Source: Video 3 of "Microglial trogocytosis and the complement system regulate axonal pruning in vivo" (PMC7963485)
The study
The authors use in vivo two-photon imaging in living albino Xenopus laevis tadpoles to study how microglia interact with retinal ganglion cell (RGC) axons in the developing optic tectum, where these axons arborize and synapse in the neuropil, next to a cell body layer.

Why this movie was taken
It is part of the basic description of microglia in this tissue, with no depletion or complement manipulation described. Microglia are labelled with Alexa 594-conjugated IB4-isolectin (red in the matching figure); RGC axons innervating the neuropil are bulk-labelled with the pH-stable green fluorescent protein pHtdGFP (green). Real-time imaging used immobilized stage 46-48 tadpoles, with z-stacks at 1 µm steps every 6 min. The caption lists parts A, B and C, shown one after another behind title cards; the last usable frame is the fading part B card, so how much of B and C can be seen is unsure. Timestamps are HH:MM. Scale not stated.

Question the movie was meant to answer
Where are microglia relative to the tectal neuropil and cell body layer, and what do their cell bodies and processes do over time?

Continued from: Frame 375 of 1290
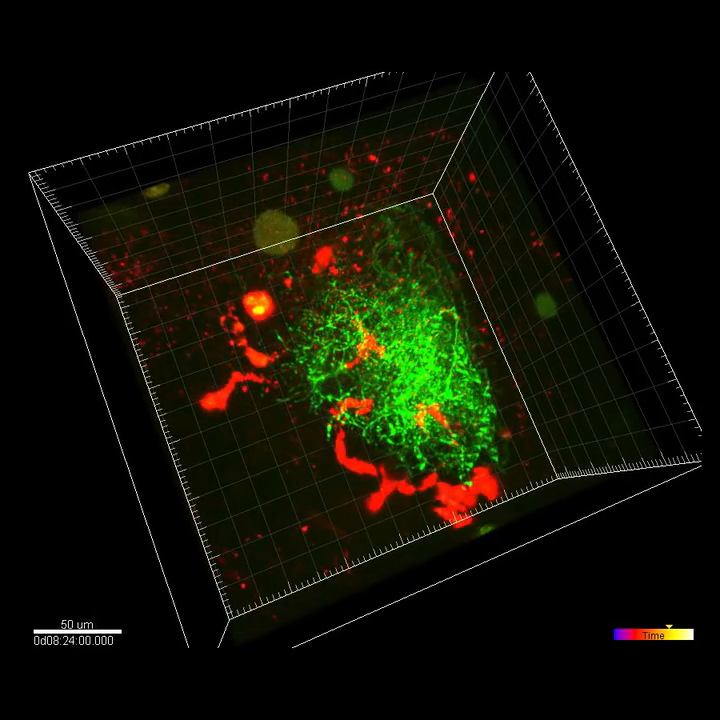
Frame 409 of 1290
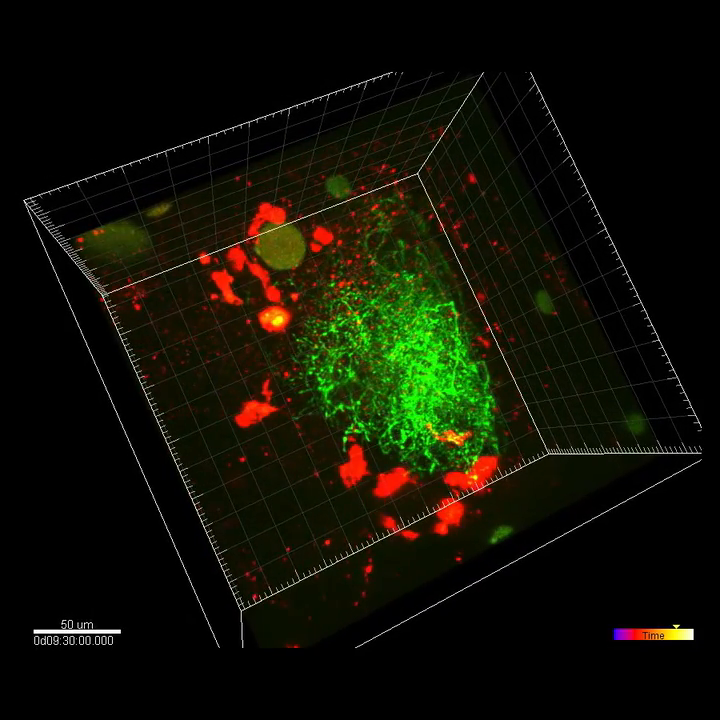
Microglia now leave the neuropil faster than they enter it, so by 9:30 only one clear microglial body still overlaps the dense RGC arbors. The cell at the arbor edge thins its inner mass from 8:36 and gathers its body outside by 9:06. A thin process still touches the axons at 9:18 and is nearly withdrawn by 9:30. This supports my one-cell reading of the curved arm and suggests that the trailing adhesion releases last.

The cell over the arbors stretches outward at 8:54 and is mostly out by 9:06, then probably joins the microglia near the GFP-channel spot's host. Its mixed signal disappears outside, pointing to overlap rather than uptake. The deep cell stays but shifts and turns toward the far edge.

A distant cell retracts its axon-directed process and compacts. Bodies gathering beyond the host may include migrants, though newly visible faint bodies suggest that depth also changed. The host keeps its spot, and the RGC layout persists.

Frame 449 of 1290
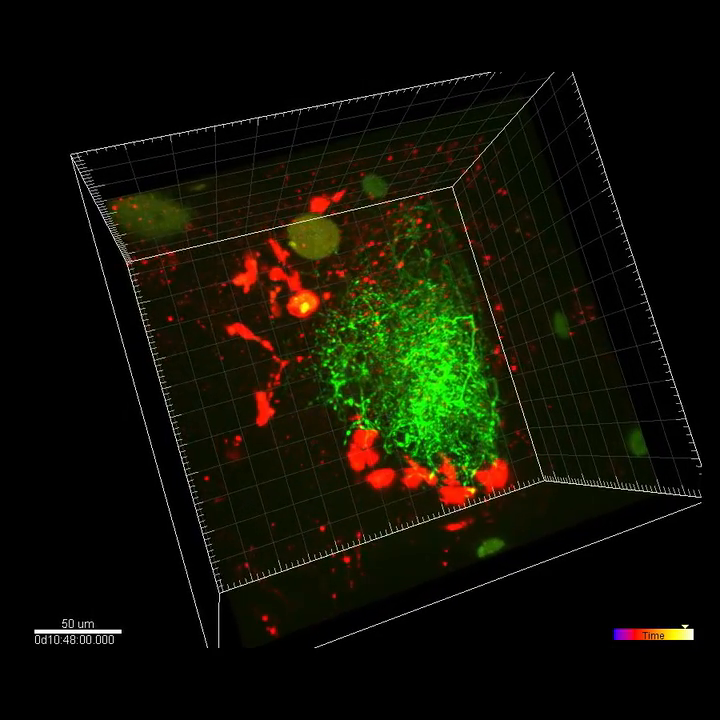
The microglia complete their retreat from the dense retinal arbors and regroup along the border. The last deep cell sends its bulk toward the far edge by 9:42, its inner remnant thins through 10:12, and by 10:36 a row of compact microglial bodies lines that border. Its mixed signal inside the arbors disappears as it leaves, which again favours overlap with axons over uptake. Sampling continues from outside: a cell at the near edge extends a tip among the outer axons at 10:12 and withdraws it by 10:24.

The distant cell reverses its earlier retraction, reaching toward the axons at 9:42. By 9:54 a thin bridge links it to an elongated mass, either another cell or part of a stretched one. Between 10:36 and 10:48 its leading mass moves about 20 µm along the border, drawing the connection into a beaded strand, probably a rear adhesion that has not yet released.

The host keeps its GFP-channel spot, and the RGC layout shows no obvious loss.

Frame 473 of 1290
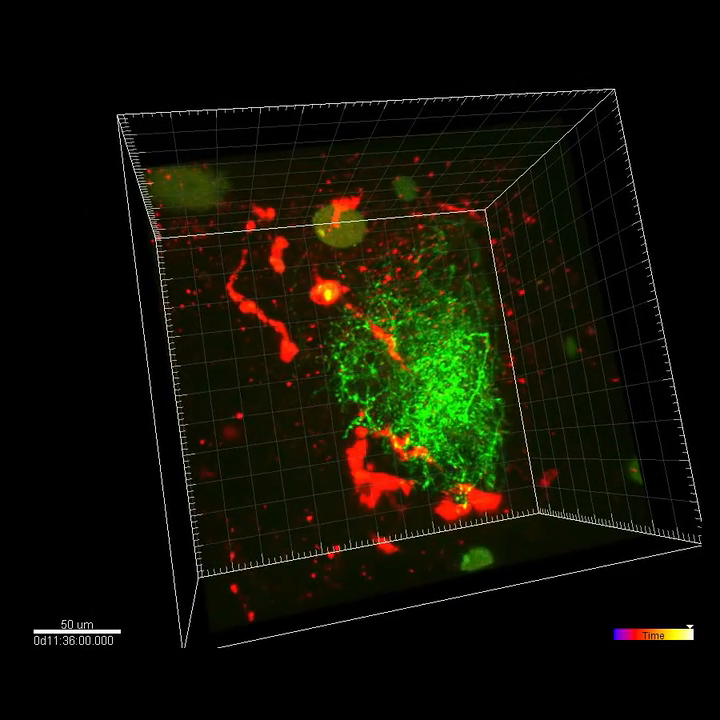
The microglia re-enter the neuropil they had just vacated, from two sides. At the far edge, a cell in the border row pushes a lobe among the RGC arbors by 11:00, detaches in projection by 11:12 and stretches along the branches by 11:24, the familiar lead-then-follow sequence. Meanwhile, a process emerges on the axon side of the GFP-channel spot's host at 11:06 and by 11:12 is a separate rod, moving deeper by 11:24 with a thin, beaded tail. It is probably a neighbour that passed the host, which remains in place with its spot. Both entrants show mixed signal among the axons, so overlap again explains it without uptake.

I read the distant cell's strand as a rear adhesion about to release, but its leading mass instead draws back by 11:00. The strand refills, and by 11:36 the cell spans about 70 µm, having extended a thin process away from the neuropil. Cytoplasm probably flows both ways along such bridges. The RGC mesh persists.

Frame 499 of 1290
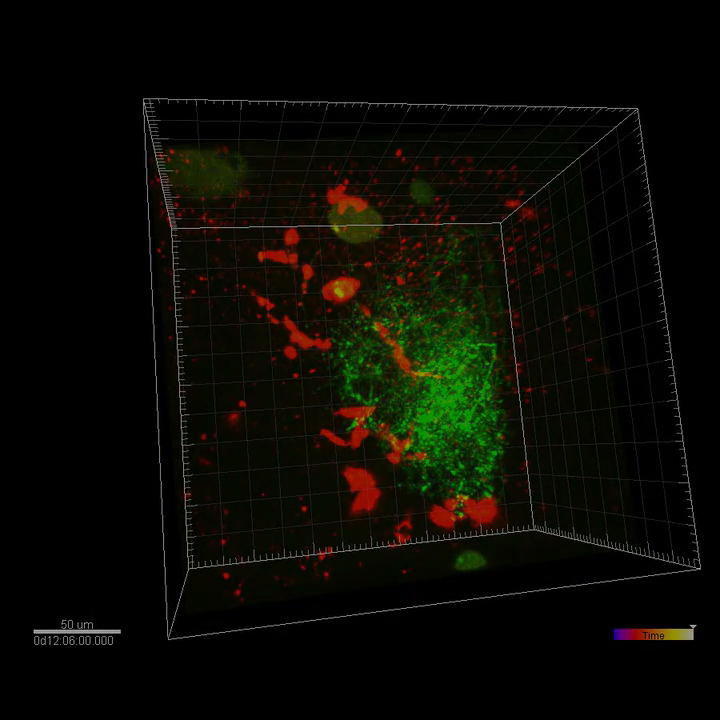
The microglia end this sequence still probing and re-entering, so the earlier emptying of the neuropil was temporary. The rod among the RGC arbors bends a fine tip toward the densest axons by 11:48, then lengthens it to about 15-20 µm by 12:06 while its beaded rear still trails toward the border, as if the front explores before the tail releases.

The distant cell's strand draws in by 11:54, then by 12:06 a new arm reaches the outermost axons. Cytoplasm gathered from one extension probably feeds the next. At the far edge, the border mass branches at 11:48 and by 12:06 resolves into a forked body at the outer arbors and a compact one left outside, favouring two cells. The entrant beside them compacts and re-branches among the axons.

The host keeps its GFP-channel spot. Over 12 hours the RGC layout shows no gross loss, though single-branch changes would escape this view. The final dimming is a display fade at 12:06.

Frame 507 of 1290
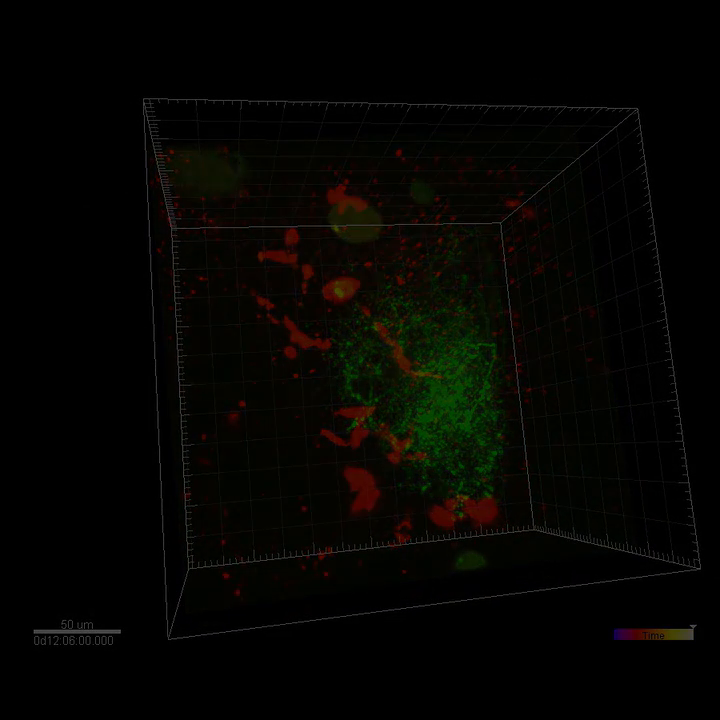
The microglia and retinal axons do not change here: the clock stays at 12:06 and both labels dim together as the display fades, so neither IB4 binding nor pHtdGFP is being lost.

This last state leaves microglia on both sides of the neuropil border, with somata mostly outside the dense RGC arbors while one beaded rod and a branched cell lie over them, and others reach the outer axons. Because individual cells entered, left and re-entered over the 12 hours, that arrangement is best read as a snapshot of continual exchange, not as fixed territories. What draws cells in or out, whether axon-derived signals, local debris or undirected wandering, cannot be told from this sequence. The GFP-channel spot is still in its host, but its origin remains unresolved, since its uptake was never seen.

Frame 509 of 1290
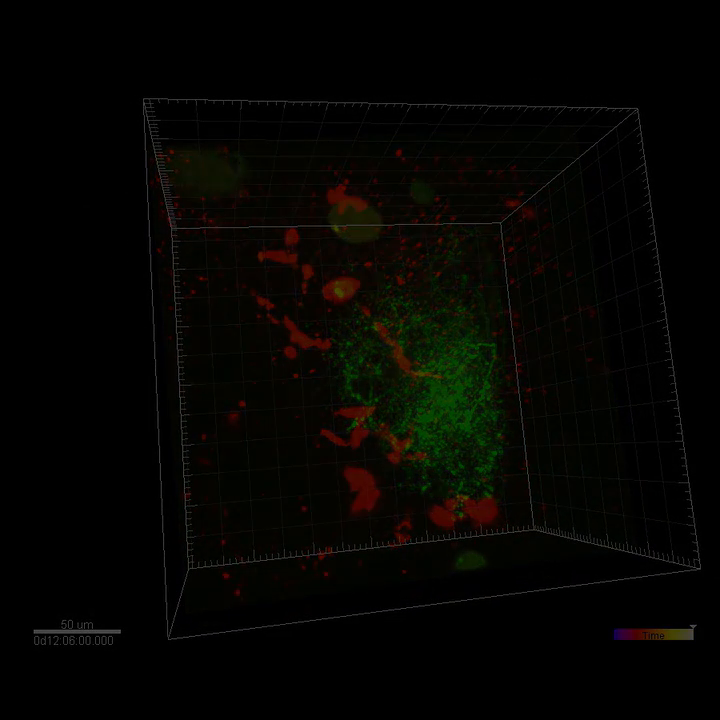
The microglia and RGC axons show no change here: the clock remains at 12:06, every cell holds its shape, and the dimness is still the display fade, not loss of IB4 or pHtdGFP.

The held view does bear on the unresolved GFP-channel spot. Several large, smooth bodies outside the arbors also carry a diffuse signal in that channel, and one of them lies against or overlaps an IB4-positive cell. That body has about as much signal in the IB4 channel as in the GFP channel, as broad autofluorescence would give. These bodies look unlike the fine, beaded axons, so they are probably autofluorescent cells or material and not RGC processes, and signal in this channel is probably not specific to axons. The spot in the host microglia is more compact than these bodies, so engulfed axonal material remains possible, but its persistence alone cannot establish that.

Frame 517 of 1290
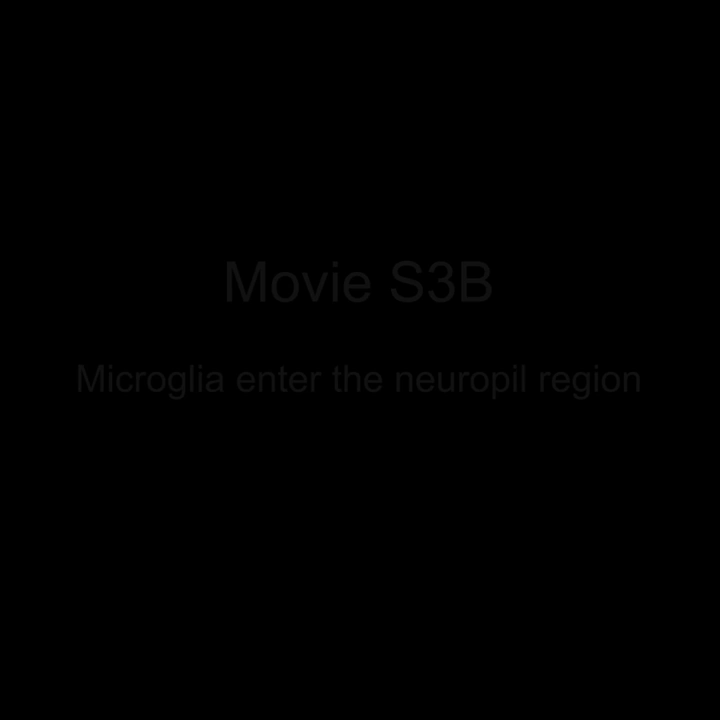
The microglia and RGC axons show no new behaviour here: the clock stays at 12:06 until part A fades out, and the part B card states that microglia enter the neuropil region.

Part A is consistent with that claim but does not settle it. Microglia repeatedly sent a process over the outer RGC branches, brought the body in behind it and later withdrew, which would let a mobile phagocyte sample synapse-rich tissue without residing there. What I saw was overlap in a projected volume. One cell stayed over the densest axons for more than three hours while the view tilted, which makes a cell far above or below the arbors less likely. But it also moved during that time, so a cell crawling close to the neuropil surface could look the same.

Real entry would need a soma or process with labelled axons on all sides in depth, or arbors displaced around it. Entry alone would not show engulfment, since a cell can squeeze between axons without taking up any of them.

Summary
Tectal microglia behave as mobile sentinels of the retinal input: they probe the neuropil from outside, sometimes bring the whole cell into its outline, then leave. At time zero most IB4-labelled somata lay beside the pHtdGFP-labelled RGC arbors. By 24 minutes one had moved about 30 µm behind a leading process; by 1:48 it had mostly withdrawn. The same cycle of extending, choosing among arms, moving the soma and drawing up the rear recurred along and across the border, reaching the densest arbors in projection by 5:42. Protrusion built on actin, and in thicker branches probably microtubules [PMC9674339], with adhesion and actomyosin contraction may drive it, though none was labelled. Many probes were withdrawn without soma movement. From about 8:36 to 10:36 cells left the dense arbors and regrouped at the border; from 11:00 others returned, until part A ended at 12:06. Part B then shows, in four looping close-ups, cells reaching the neuropil edge or sitting among crisp axons. Part C shows somata that mostly stay outside while branched processes reach the outer axons and retract. The RGC mesh kept its gross layout, so these visits caused no obvious large-scale loss. Uptake of axonal material was not identified in this movie.

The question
Largely answered for behaviour. Microglial somata lie mostly outside and along the neuropil, with a changing minority over it (frames 99, 175, 449). Processes extend, branch and retract between 6-minute stacks, often across outer RGC branches, while somata intermittently travel roughly 20–35 µm (frames 123–141, 273–315). Cells enter and leave the neuropil's outline (frames 141–175, 293, 409–499). Part B (frames 640–890) is stronger evidence of entry than part A. One cell sends out a lead by 0:18 on its panel clock, has its body among the axons by 0:30, straddles a bright axon, and is gone from view at 2:42. Part C (frames 1030–1280) separates probing from entry: one soma stays outside while forked processes reach the axons from about 0:24 to 1:00, then shrink by 1:12. Two points stay open: the cell body layer is unlabelled, so its position is inferred, and it is not stated whether the close-ups are single optical planes, so axons on all sides in depth are likely but unproven.

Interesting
1. One microglial cell kept a compact GFP-channel spot and stayed nearly stationary for 12 hours while neighbours roamed. The spot was bright until about 4:48, faded to a little over half by about 6:06, partly recovered, and brightened abruptly at 8:18 just as large faint bodies came into view. Depth or optics probably explain these swings, since one nearby smooth body dimmed and recovered too. The spot may be a phagolysosome; in zebrafish, brain macrophages loaded with undigested debris or beads migrate less [PMC4819607]. Confidence is high that the host persisted, moderate that the spot is one body throughout, low about its origin or any effect on motility. Tests: lysosomal dye, spectral imaging, unlabelled-axon controls, and speed compared with spot content.

2. Moving microglia often became two masses joined by a thin, beaded bridge, and some bridges refilled. Nucleus and cytoplasm may squeeze in steps through tight spaces. Confidence is moderate, because two touching cells sometimes looked alike. Test: sparse membrane and nuclear labels, with myosin II inhibition.

3. Microglia vacated the dense arbors within about two hours, then re-entered. A shared cue, such as RGC activity or injury-released ATP, could coordinate this; chance among few cells is equally plausible, and the probable depth shift at 8:18 complicates counting. Confidence in coordination is low. Test: track cells in many tadpoles against randomized tracks, while varying visual stimulation or blocking purinergic receptors.

